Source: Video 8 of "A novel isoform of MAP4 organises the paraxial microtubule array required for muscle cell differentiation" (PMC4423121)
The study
The authors use C2C12 cells, a mouse myoblast line that can be induced to differentiate into muscle cells in culture, to study how the microtubule network is arranged during differentiation. They deplete individual proteins with short hairpin RNAs (shRNAs) and film microtubules in living cells.

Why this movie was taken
It is the control for an shRNA depletion experiment. The cell carries a control shRNA (targeting luciferase, which is not a gene of these cells) and was filmed 48 h after differentiation was induced. Elongated cells with a single nucleus were selected for this analysis. The cell expresses EB3-tdTomato, which labels the ends of growing microtubules; these growing ends are called comets. Single greyscale panel, live fluorescence microscopy at 37°C, one frame every 3 s for 120 s (41 frames), with the time printed at top left. Scale bar (white, vertical) 10 µm.

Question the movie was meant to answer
How do growing microtubule ends move in a control differentiating cell, in terms of direction relative to the long axis of the cell, speed and duration of growth?

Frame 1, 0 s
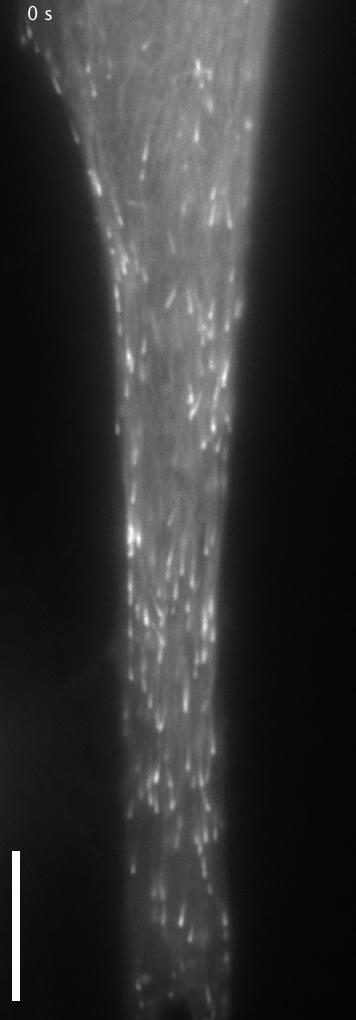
This differentiating myoblast is building its microtubules along its length. Microtubules are polar tubulin polymers, and their plus ends alternate between growth and shrinkage. EB3 binds the freshly added, nucleotide-cap region of a growing plus end and comes off as that lattice matures, so each comet has a bright head and a fading tail, and it disappears when growth stops. EB3-tdTomato therefore reports growth only, not pausing or shrinking ends. In other work, myoblasts entering differentiation elongate, shift microtubule nucleation from the centrosome to the nuclear envelope, and arrange microtubules parallel to the long axis, an array that supports cell shape and transport. The luciferase shRNA should leave this machinery intact, so the cell sets the baseline for growth direction, speed and duration.

Dozens of plus ends are growing at once, both in the broad region, probably nearer the nucleus, and throughout the roughly 7 µm wide process. Nearly all comets, 1–2 µm long, lie within a small angle of the long axis, and faint aligned filaments between them are probably EB3 weakly decorating older lattice. In the close-up, many comets are brighter at the end farther from the broad region, suggesting outward growth toward the tip. One frame cannot give speed or lifetime; movement must confirm direction.

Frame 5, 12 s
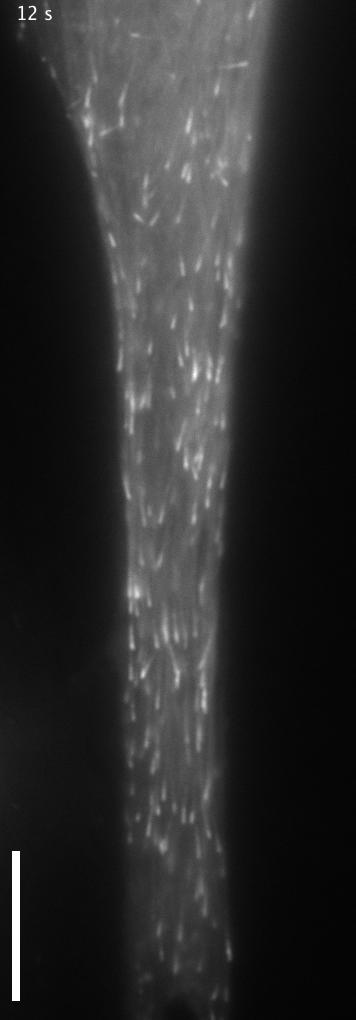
The plus ends in the process grow overwhelmingly away from the broad region, so movement confirms the outward direction suggested by comet shape. Along one edge, a bright cluster of EB3-tdTomato comets advances about 4 µm in 12 s, and a lone comet deeper in the process covers about 3 µm. That gives growth of roughly 0.25–0.3 µm/s, or 15–20 µm/min, with no obvious stall between frames. These ends have therefore grown for at least 12 s. I cannot pick out a clear comet running back toward the broad region, although crowding could hide a few.

The cluster probably consists of several neighbouring microtubules elongating at similar rates, perhaps along a shared bundle. EB3 is exchanging at each tip rather than being carried as cargo.

In the broad region, a few ends grow nearly across the cell, two of them in opposite directions. Alignment is therefore looser there, probably because the narrow process and its existing microtubules guide growth lengthwise.

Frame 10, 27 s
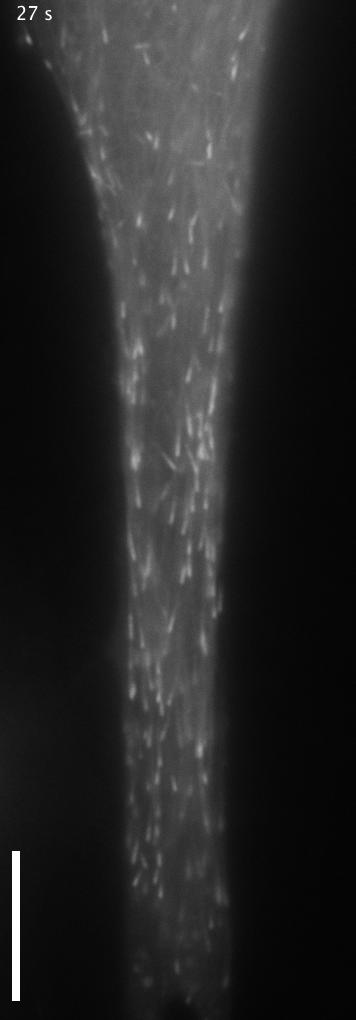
The array keeps its outward polarity while its growing ends turn over. Two groups of EB3 comets, one on each side of the process, each advance about 3.5–4 µm in 15 s toward the tip. Growth therefore stays near 0.25 µm/s, with no clear pause, and some plus ends last at least 15 s. I still cannot follow a comet back toward the broad region.

A few plus ends grow obliquely inside the process. One leaves the side and grows inward and tipward at about 0.3–0.4 µm/s, and its comet becomes steeper, turning toward the long axis. Existing bundles or crosslinkers probably deflect it, which would help keep the array parallel. Another oblique comet fades, either because growth stopped or because the tip left focus. In the broad region, one end grows steadily crosswise for about 9 s, so lengthwise guidance is weaker there. Such ends differ in angle but not obviously in growth rate.

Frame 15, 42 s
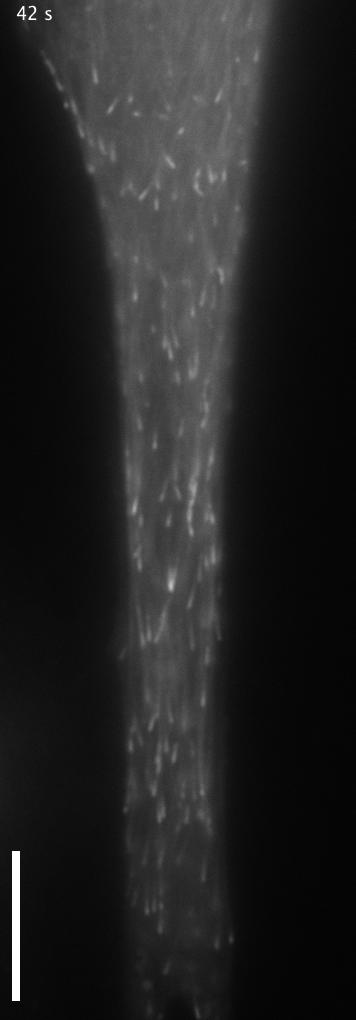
Plus ends keep growing toward the tip, and some now converge as they do. Near mid-process, two EB3 comets about 0.8 µm apart draw together over 15 s and form one bright, compact spot. The straighter one covers about 4.5 µm, or 0.3 µm/s, with no visible pause. Two overlapping growing ends explain the brightness better than extra EB3 on one tip. Alongside, several comets line up nose to tail, probably growing along a shared bundle. Crosslinkers could keep such neighbours parallel, though these frames cannot show them.

The oblique end followed earlier has steepened further, growing about 3 µm in 9 s before its comet is lost, consistent with redirection followed by growth arrest or loss of focus.

In the broad region, comets follow the flaring edge while two ends grow crosswise in opposite directions at about 0.2–0.3 µm/s. Near the far end, a pair of comets advances little over the last 6 s, perhaps slowing at a local obstacle. I still see no clear backward runner.

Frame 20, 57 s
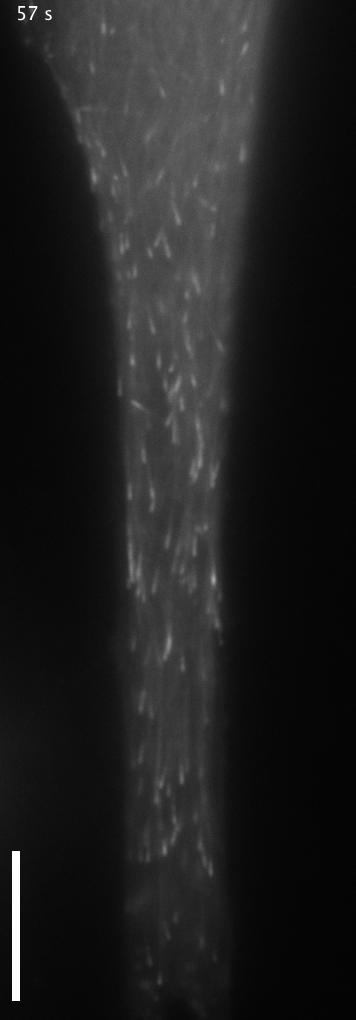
The outward-growing array persists, and one plus end now runs against it. Near mid-process, an end starts almost crosswise, nearly stalls for about 3 s, then tilts toward one side and slightly back toward the broad region. It covers roughly 2.5 µm in 12 s, but at about 0.3 µm/s once it restarts, so it grows at a normal rate after a brief pause. It is the first growing end I can follow with a backward component, so outward polarity is strong but not absolute. It may grow from a misoriented microtubule or be deflected by bundles; an obstacle could explain the pause.

The merged EB3 comet stays together for another 4 µm, so two ends probably share a track; at least one has now grown for about 30 s. The nose-to-tail group advances similarly but spreads into several side-by-side comets, supporting separate microtubules. An edge comet covers nearly 5 µm at about 0.3 µm/s without pausing.

The slow pair near the far end splits in behaviour. The end nearer the edge speeds up, gains about 1.5 µm in 6 s and is then lost by 51 s, so its slowing was a pause rather than an arrest. Its neighbour gains about 1 µm, then stays almost in place to 57 s. In the broad region, a crosswise end reaches the flaring edge and dims.

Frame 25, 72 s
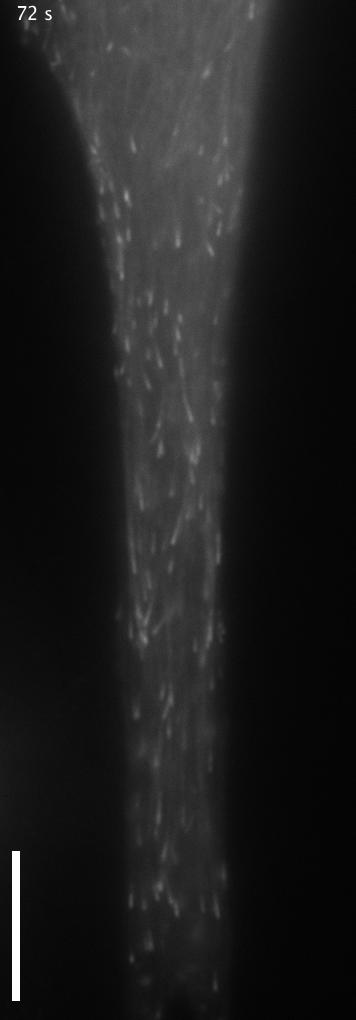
The cell's sides redirect plus ends that grow crosswise, so stray growth becomes lengthwise. Near mid-process, an end starting nearly crosswise reaches the side, then bends sharply and follows it tipward, covering about 3–4 µm at roughly 0.3 µm/s. EB3 faintly marks the curved lattice behind it, so the microtubule itself has bent. The cortex or edge-hugging bundles probably guide this turn. The backward-tilted end seen earlier also reaches the opposite side, and appears to follow it toward the broad region at about 0.2 µm/s. The boundary therefore imposes an axis but not a direction; outward polarity probably depends on where and how microtubules are nucleated.

Most ends still grow outward: comets along both sides gain 3.5–4 µm in 15 s, and a long oblique comet gains about 4 µm without pausing. A new oblique end crosses to the opposite side, joining comets there. Near the far end, a row of comets advances only about 3 µm, so growth may be slower there.

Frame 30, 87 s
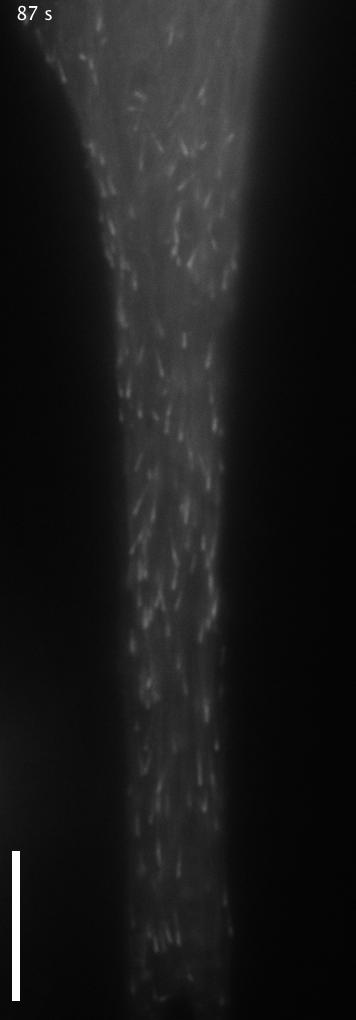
The sides of the process gather plus ends that arrive from different angles into shared lengthwise tracks. The oblique end that was crossing at 72 s meets the edge within about 6 s, and its EB3 comet joins the others there in one compact group. That group then travels tipward, about 3 µm over the whole interval (0.2 µm/s), so meeting neighbours does not stop growth, although this crowded group is slower than many lone ends. On the opposite side, comets follow the slightly curved edge at about 0.35 µm/s.

Growth rate is less uniform than direction. A bright mid-process cluster slows to about 0.2 µm/s as it dims and broadens, probably because some of its ends are stopping or separating. The row near the far end advances only 2–3 µm, which supports slower growth there, although replacement of lost ends could mimic it.

In the broad region, several short comets appear at mixed angles, so alignment still weakens there. I can no longer follow the backward-growing end.

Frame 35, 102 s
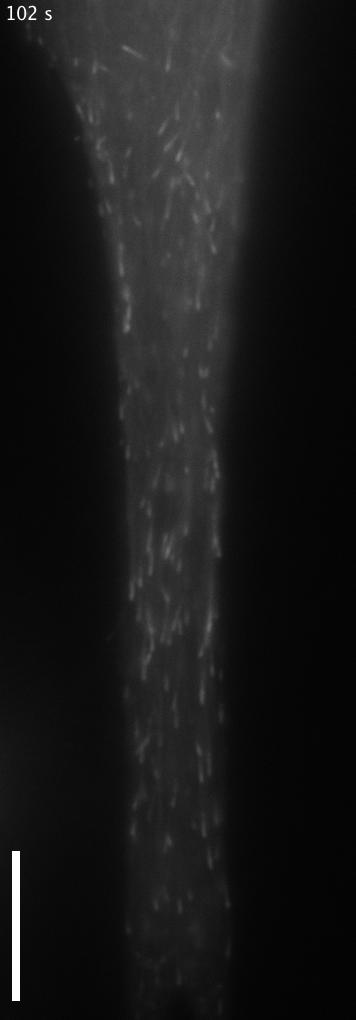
The myoblast keeps extending plus ends toward the tip, and its sides again straighten stray growth. In mid-process, an oblique end reaches one side within about 6 s at roughly 0.4 µm/s and becomes lengthwise, catching up with an end already growing there at only about 0.2 µm/s. The two then cannot be told apart, and the comets along that side continue tipward. Opposite it, an edge comet covers about 4.5 µm at 0.3 µm/s, so running along the cortex or edge bundles does not obviously slow growth.

A compact EB3 spot in the middle advances at only about 0.2 µm/s, then resolves into several parallel comets in the last 3 s. This supports the view that bright spots are neighbouring microtubules whose growing ends briefly overlap, with their separation probably reflecting slightly different growth rates.

Near the far end, the row of comets gains about 2 µm in 9 s, then breaks up and is largely lost by 102 s. The loss falls close to where the process divides around a rounded gap, so many of these ends probably stop growing as they meet that margin, although loss of focus could contribute. In earlier tubulin imaging of differentiated control C2C12 cells, most microtubules reaching the cortex stopped growing at once and were captured there (PMC1971230); captured, paused ends would lose EB3. The broad region still contains ends at mixed angles, but I can follow no clear backward runner.

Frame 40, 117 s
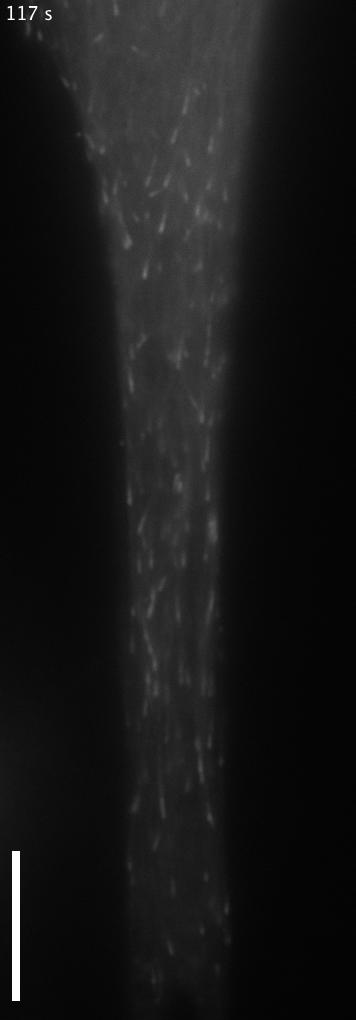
The narrowing base of the process funnels plus ends into lengthwise growth. Along the flaring edge, two EB3 comets side by side draw together over about 9 s and become one compact spot while advancing roughly 2 µm (about 0.25 µm/s). This is the same convergence seen earlier in mid-process, here probably imposed by the tapering sides. A slightly oblique end nearby grows about 4.5 µm tipward in 15 s (0.3 µm/s) without stalling.

Other ends in the broad region grow more slowly. A bright comet between these two advances only about 1 µm in 6 s, then fades, consistent with growth slowing before it stops, although loss of focus is possible. Another grows nearly crosswise at about 0.2 µm/s, so neither alignment nor growth rate is uniform there.

Near the far end, an edge comet gains only about 2.5 µm in 12 s, again supporting slower growth, while others appear behind it. The array thus keeps its outward polarity as individual ends turn over; I can follow no backward runner.

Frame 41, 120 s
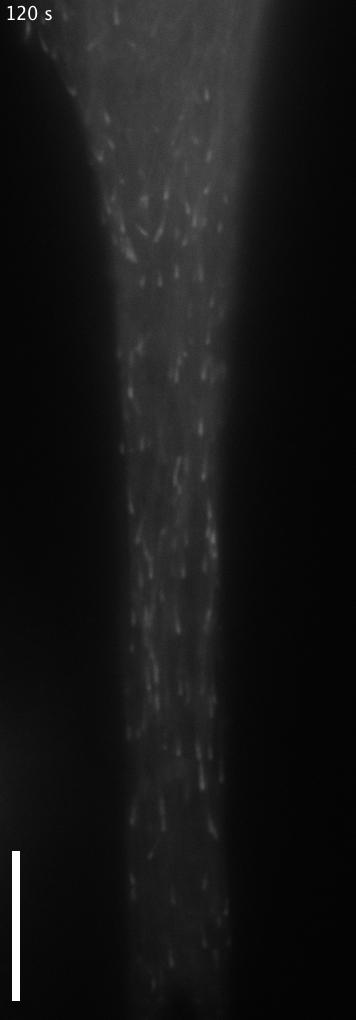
The plus ends keep their outward growth through the last interval, and in the tapering base they still approach one another from different angles. The compact EB3 group at the flaring edge advances about 0.9 µm in 3 s (0.3 µm/s) and draws out into a wedge, consistent with several neighbouring ends rather than one very bright tip. Beside it, two oblique ends, tilted toward each other, each gain roughly 0.7–0.9 µm tipward. They do not meet before filming ends, so whether they would cross, bundle or stop is unknown.

Over the movie, this control cell shows mostly lengthwise, tipward growth, typically about 0.25 µm/s and mostly 0.15–0.32 µm/s, rare backward growth, and looser alignment in the broad region. Growth also slows slightly, by roughly 10–15% from the first third to the last in every part of the cell; light exposure is one possible cause, which this movie cannot test. Many ends were followed for 12–15 s, several for 24–40 s, and the comet that merged in mid-process for about 45 s. Crowding and focus loss make many of these minimum durations, while unnoticed handovers between neighbours could lengthen a few. Outward polarity probably reflects nucleation nearer the nucleus, while cell sides and existing bundles supply the axis.

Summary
This elongated myoblast keeps a lengthwise, polarized microtubule array while the growing plus ends that build it constantly turn over. EB3 marks a plus end only during growth, so each comet reports one elongating microtubule. From 0 to 12 s, dozens of ends grow along the process, nearly all away from the broad region and toward the tip, and this bias lasts to 120 s. Some ends start obliquely or crosswise and are then straightened: one steepens between 12 and 42 s, and others reach a side and turn along it by 72, 87 and 102 s. Neighbouring ends also converge into compact groups (42, 87 and 117 s). One end grows slightly back toward the broad region (45–72 s). Alignment stays looser in the broad region. Growth slows by roughly 10–15% over the movie, for a reason it does not show. Nucleation nearer the nucleus probably sets the polarity, while cell sides and existing bundles probably supply the axis. The whole cell loses more than half its brightness smoothly, probably from bleaching, so fewer visible comets need not mean less growth.

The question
The movie answers direction clearly, speed well and duration only partly. Of 243 ends tracked across the movie, 230 (about 95%) grew tipward within 30° of the long axis. In the process almost all did; in the broad region about a third lay more than 20° off it. I could confirm only one end with a backward component; other apparent backward tracks were no more frequent than chance linking would give. The median speed is about 0.24 µm/s (15 µm/min), with most ends between 0.15 and 0.32 µm/s (9–19 µm/min), often without visible pauses. Many ends were followed for 12–15 s, several for 24–40 s, and the merged mid-process comet for about 45 s (27 to about 75 s). Many durations are minimum values because crowding, dimming and focus loss hide starts and stops; tracks shorter than 12 s were not counted, and a few long ones may join neighbouring ends. One control cell cannot show what any depletion changes.

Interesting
1. Crosswise ends bend at the cell side and grow on lengthwise (72 and 102 s). The cortex or edge bundles may act as a guide rail. In earlier tubulin imaging of differentiated control C2C12 cells, most ends reaching the cortex instead stopped at once and were captured (PMC1971230); EB3 would not show such paused ends, so this movie favours the ones that keep growing. I am fairly confident of the turning, but not of its cause or how common it is. Imaging tubulin and membrane together, and varying cell width on micropatterns, would test it.

2. Separate comets merge and travel together (42–57, 87 and 117 s). Growing ends may be captured onto shared bundles by crosslinkers or motors. Convergence is clear, but physical contact is not, since overlap in depth could mimic it. Super-resolution or volumetric imaging, then crosslinker depletion, would distinguish these.

3. Comets near the far end advance more slowly, about 0.2 µm/s against 0.25–0.27 in mid-process, and some vanish close to where the process divides around a rounded gap (87–102 s). Arrest at that margin is a simple explanation for the vanishing; local regulators could also slow growth beforehand. Slowing does not always end in arrest, since one end there resumed normal growth before it was lost (36–51 s). My confidence in the slower rate is moderate, but low for its cause, because focus loss or replacement of comets could mimic it. Tracking speed and lifetime against distance from the margin in many cells, with three-dimensional imaging, would test it.

